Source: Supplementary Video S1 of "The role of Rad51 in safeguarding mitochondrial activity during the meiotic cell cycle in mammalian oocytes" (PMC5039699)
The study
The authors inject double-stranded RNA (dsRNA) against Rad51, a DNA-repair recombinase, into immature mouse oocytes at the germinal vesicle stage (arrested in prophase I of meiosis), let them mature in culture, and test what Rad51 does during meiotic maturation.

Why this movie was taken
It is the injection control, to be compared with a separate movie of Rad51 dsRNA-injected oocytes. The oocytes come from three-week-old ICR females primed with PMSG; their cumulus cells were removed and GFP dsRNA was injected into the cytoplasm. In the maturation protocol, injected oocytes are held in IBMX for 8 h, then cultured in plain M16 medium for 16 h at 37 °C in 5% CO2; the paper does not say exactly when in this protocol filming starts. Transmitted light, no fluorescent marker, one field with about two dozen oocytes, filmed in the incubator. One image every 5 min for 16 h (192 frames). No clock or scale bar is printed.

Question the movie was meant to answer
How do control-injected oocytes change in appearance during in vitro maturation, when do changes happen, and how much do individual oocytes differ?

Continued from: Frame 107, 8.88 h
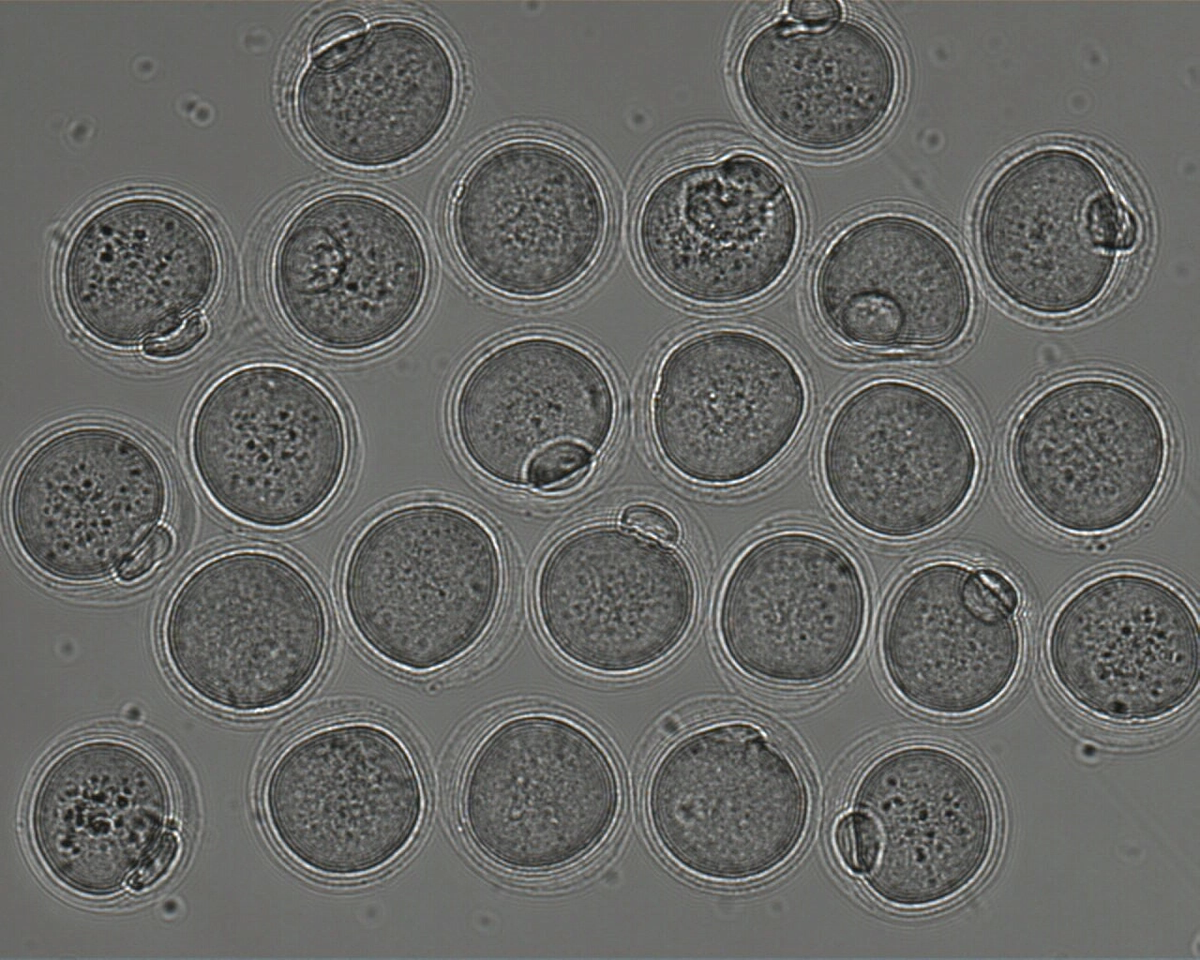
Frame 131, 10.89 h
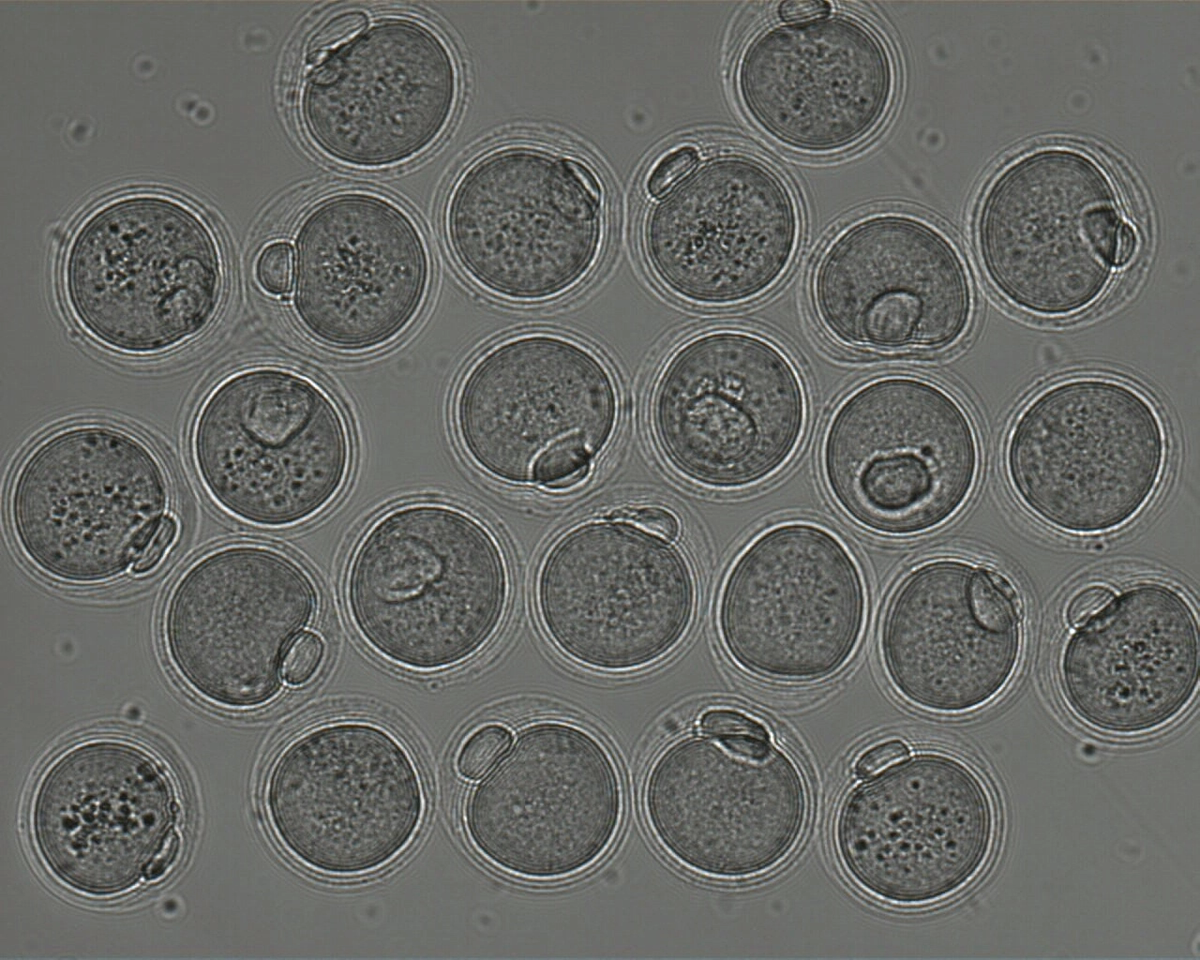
Most of the remaining oocytes now finish meiosis I, raising the count from about 14 to 22 of 25 with a first polar body. Six of the eight new bodies are evident by 9.55 h, another by 9.88 h and the last by 10.22 h, so extrusion spans roughly 6.5 to 9.5 h after the nucleoli vanished. Cells probably differ in how soon their chromosomes satisfy the checkpoint. The upper oocyte with the small vesicle buds its body elsewhere, roughly a third of the way round the cell, confirming that the vesicle was not its polar body. The oocyte left of the central one likewise divides well away from its former protrusions.

Divided eggs have probably rebuilt a spindle and are arresting at metaphase II, where EMI2 restrains APC/C. The round profiles now within several outlines are not reformed nuclei: in the oocyte just above the central one and in its right-hand neighbour, the body lies at the edge by about 9.7 h, then over the egg's face by 10.6 h. The former is briefly two-lobed, perhaps from membrane remodelling.

Three oocytes remain undivided. One tapers, possibly before anaphase. The far-right one stays quiet, while the bottom-row one keeps churning although it shows no body, so they may be held up for different reasons.

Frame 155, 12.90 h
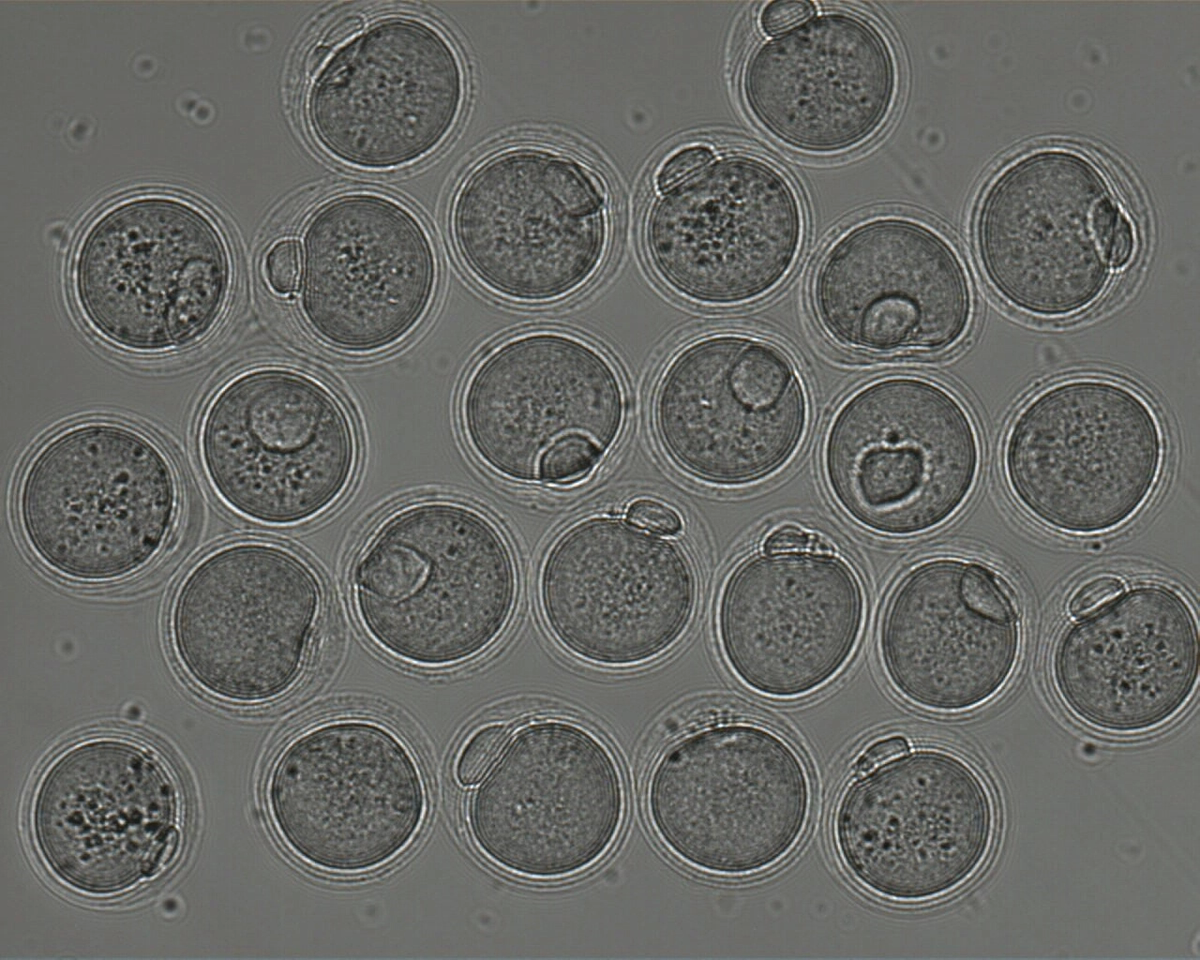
Meiosis I is nearly over, and some first polar bodies are already breaking down. The tapered oocyte, right of the central one, has budded its body by 11.23 h, so its tapering probably did precede division. That makes 23 of 25 and stretches extrusion to about 10.5 h after the nucleoli vanished. Two rounded oocytes still show no body. The one at the far right has stayed quiet and may be held in meiosis I; the one in the bottom row keeps churning, so it may have passed anaphase without pinching off a body, though no chromosomes are visible to tell.

Three bodies disappear abruptly, each within a single five-minute step: the leftmost oocyte's by 12.57 h, that of the egg below and right of it by 12.73 h, and a bottom-row cell's by 12.82 h. Small remnants at the same sites, and a dent left in the second egg, favour collapse over turning out of view. Mouse first polar bodies often degenerate within hours, and such speed fits membrane rupture, so a late count would underestimate maturation.

Most divided eggs otherwise change little, as expected if they are arresting at metaphase II. In the egg just above the central one, the body crosses the face by 11.56 h as the small beads around it clear.

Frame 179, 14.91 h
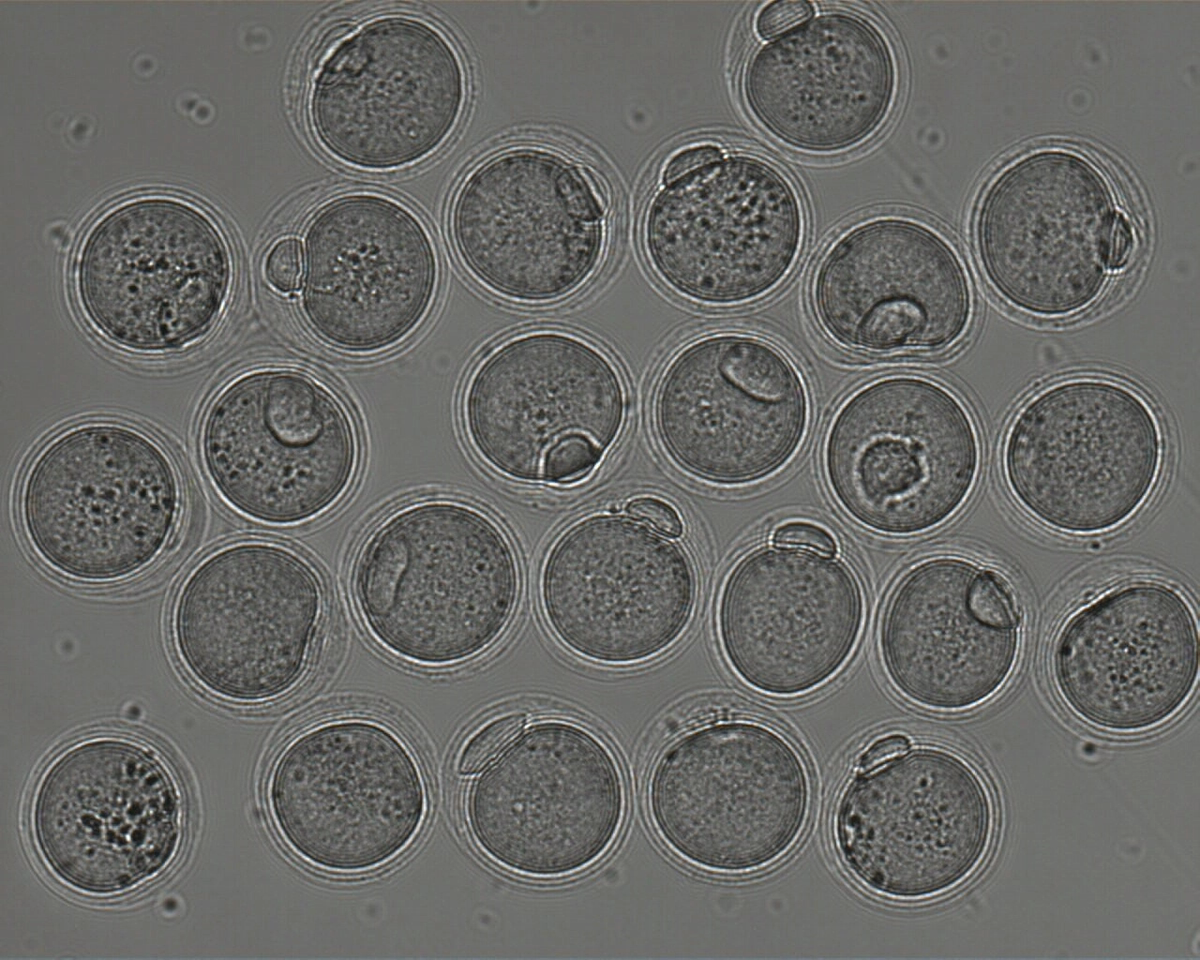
The divided eggs appear to be holding at metaphase II while more of their first polar bodies degenerate. No egg cleaves, expels a second polar body or forms a pronucleus, consistent with EMI2 still restraining APC/C. The two undivided oocytes remain round 14 h after the nucleoli vanished, so failure to complete meiosis I now looks likelier than delay. They may have failed differently: the far-right one is as quiet as it was before its neighbours divided, whereas the bottom-row one still churns.

Two more bodies go. The right-edge egg's shrinks from about 13.9 h, then collapses between 14.32 and 14.41 h; the lower-left egg's loses its outline gradually and is no longer distinct by 14.91 h. That leaves about 18 of 23 visible, with the upper-left egg's body hard to pick out among its granules. Some bodies thus deteriorate first, but the final loss can still be sudden, as in rupture.

Surviving bodies still change shape: in the egg just above the central one the body lengthens into an oval, while its right-hand neighbour's rounds up. The last bottom-row egg gathers dark granules beneath its cortex, so its organelles remain mobile during the apparent arrest.

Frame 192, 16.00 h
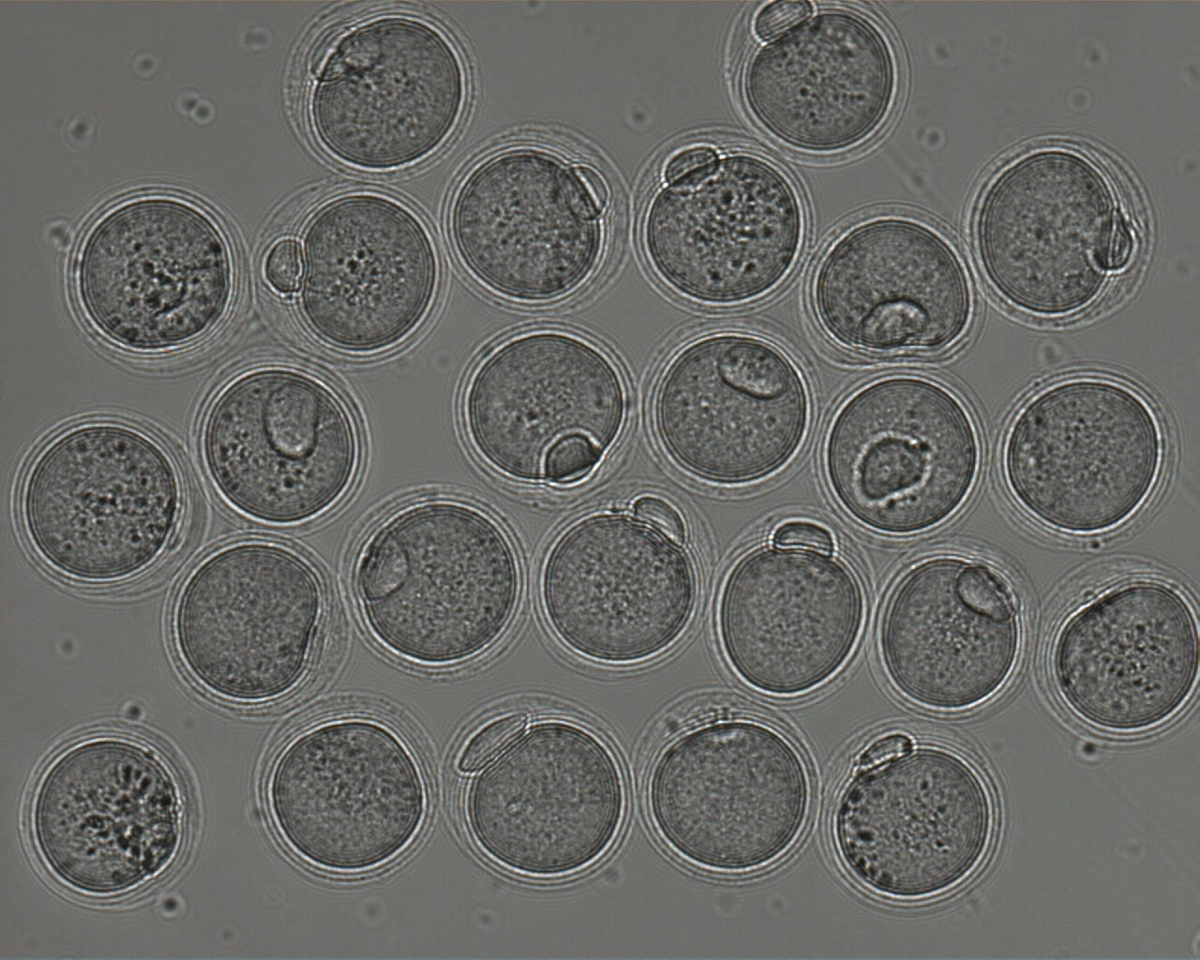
The divided eggs end the recording apparently held at metaphase II: none cleaves, forms a pronucleus or expels a second polar body, and most change little. The two undivided oocytes stay round, leaving the tally at 23 of 25, so GFP dsRNA injection left meiosis I completion largely intact.

Polar body loss pauses. Seventeen bodies remain clear. The upper-left egg's keeps a curved edge that can be followed to about 15.8 h and only faintly at 16.00 h; without the sudden collapse seen in other eggs, it is more likely obscured by the granules than lost.

Surviving bodies keep remodelling. In one left-hand egg, the round body lengthens steadily from about 15.4 h, its free end reaching further across the egg, while in a nearby egg a thin crescent broadens into a lobe by 15.4 h. In the right-hand neighbour of the egg above the central one, the body loses its rounding and becomes oval. Residual actomyosin contractility probably contributes, as could compression or turning beneath the zona. The lower-left egg's coarse granules shift toward one side of its cortex, so its organelles remain mobile.

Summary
These oocytes resume meiosis from prophase I arrest, divide very unequally and then stop again as eggs. At the start nearly all hold an intact germinal vesicle, shown by the nucleolus, in a vigorously stirred cytoplasm. Nucleoli vanish one oocyte after another between about 0.5 and 0.85 h and do not return, as expected when falling cAMP lets CDK1 dismantle the nucleus; the stirring dies down over the same period. No cell divides for about 6.5 h, while the oocytes presumably build a spindle and move it to the cortex; neither spindle nor chromosomes can be seen. During this wait organelles cluster and disperse, and the cortex makes small, mostly transient protrusions. The first polar bodies appear at about 7.0 h, 14 of 25 oocytes have one formed or emerging by 8.88 h, 22 by 10.22 h and 23 by 11.23 h. The divided eggs then appear to hold at metaphase II, since none cleaves, forms a pronucleus or expels a second polar body. From about 12.5 h some polar bodies break down, leaving 17 clear at 16.00 h.

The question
The movie answers it clearly for polar body extrusion and well for nucleolar loss. Control-injected oocytes lose their nucleoli (0.00 versus 2.85 h), remain undivided at 6.87 h, and mostly have divided by 12.90 h. Extrusion succeeds in 23 of 25 (92%) but is spread over about 4 h, against about 20 minutes for nucleolar loss. That loss is not a focal artefact, because neighbours keep their nucleoli while others lose theirs. Oocytes also differ in granularity, cortical activity and polar body survival; the 16.00 h frame alone would show only 17 clear bodies. Time since IBMX release is unknown and metaphase II is inferred. Alone, this movie says nothing about Rad51; in the companion movie most of the 20 Rad51 dsRNA-injected oocytes show no clear polar body after 16 h.

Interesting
First, five of 23 eggs lose their polar bodies within hours and a sixth is hard to see. Four collapse within a single five-minute step, one of these after shrinking, and one left-hand egg keeps a dent at the site (12.90 h), so rupture is likely. Membrane-impermeant dye and caspase reporters could separate rupture from apoptosis.

Second, the two oocytes that never divide behave differently. The far-right one stays quiet throughout, as a meiosis I block would predict. The bottom-row one, the last to lose its nucleolus, churns from about 7.5 h and changes outline by 8.7 h, much as its neighbours divide, yet forms no visible body. It may have entered anaphase without cytokinesis, or its body may be hidden. Chromosome and cyclin B imaging would tell; uninjected controls would test for injection damage.

Third, cytoplasmic motion tracks meiosis: strong in prophase, low in meiosis I and briefly intense at division. Early cortical blebs do not mark the division site: the four oocytes with clear blebs, including the upper one with a vesicle at 6.87 h, all divide well away from them, unless the cell turned. Granule position predicts it no better than chance. Imaging F-actin, myosin and spindle together could show what drives the motion and the blebs.

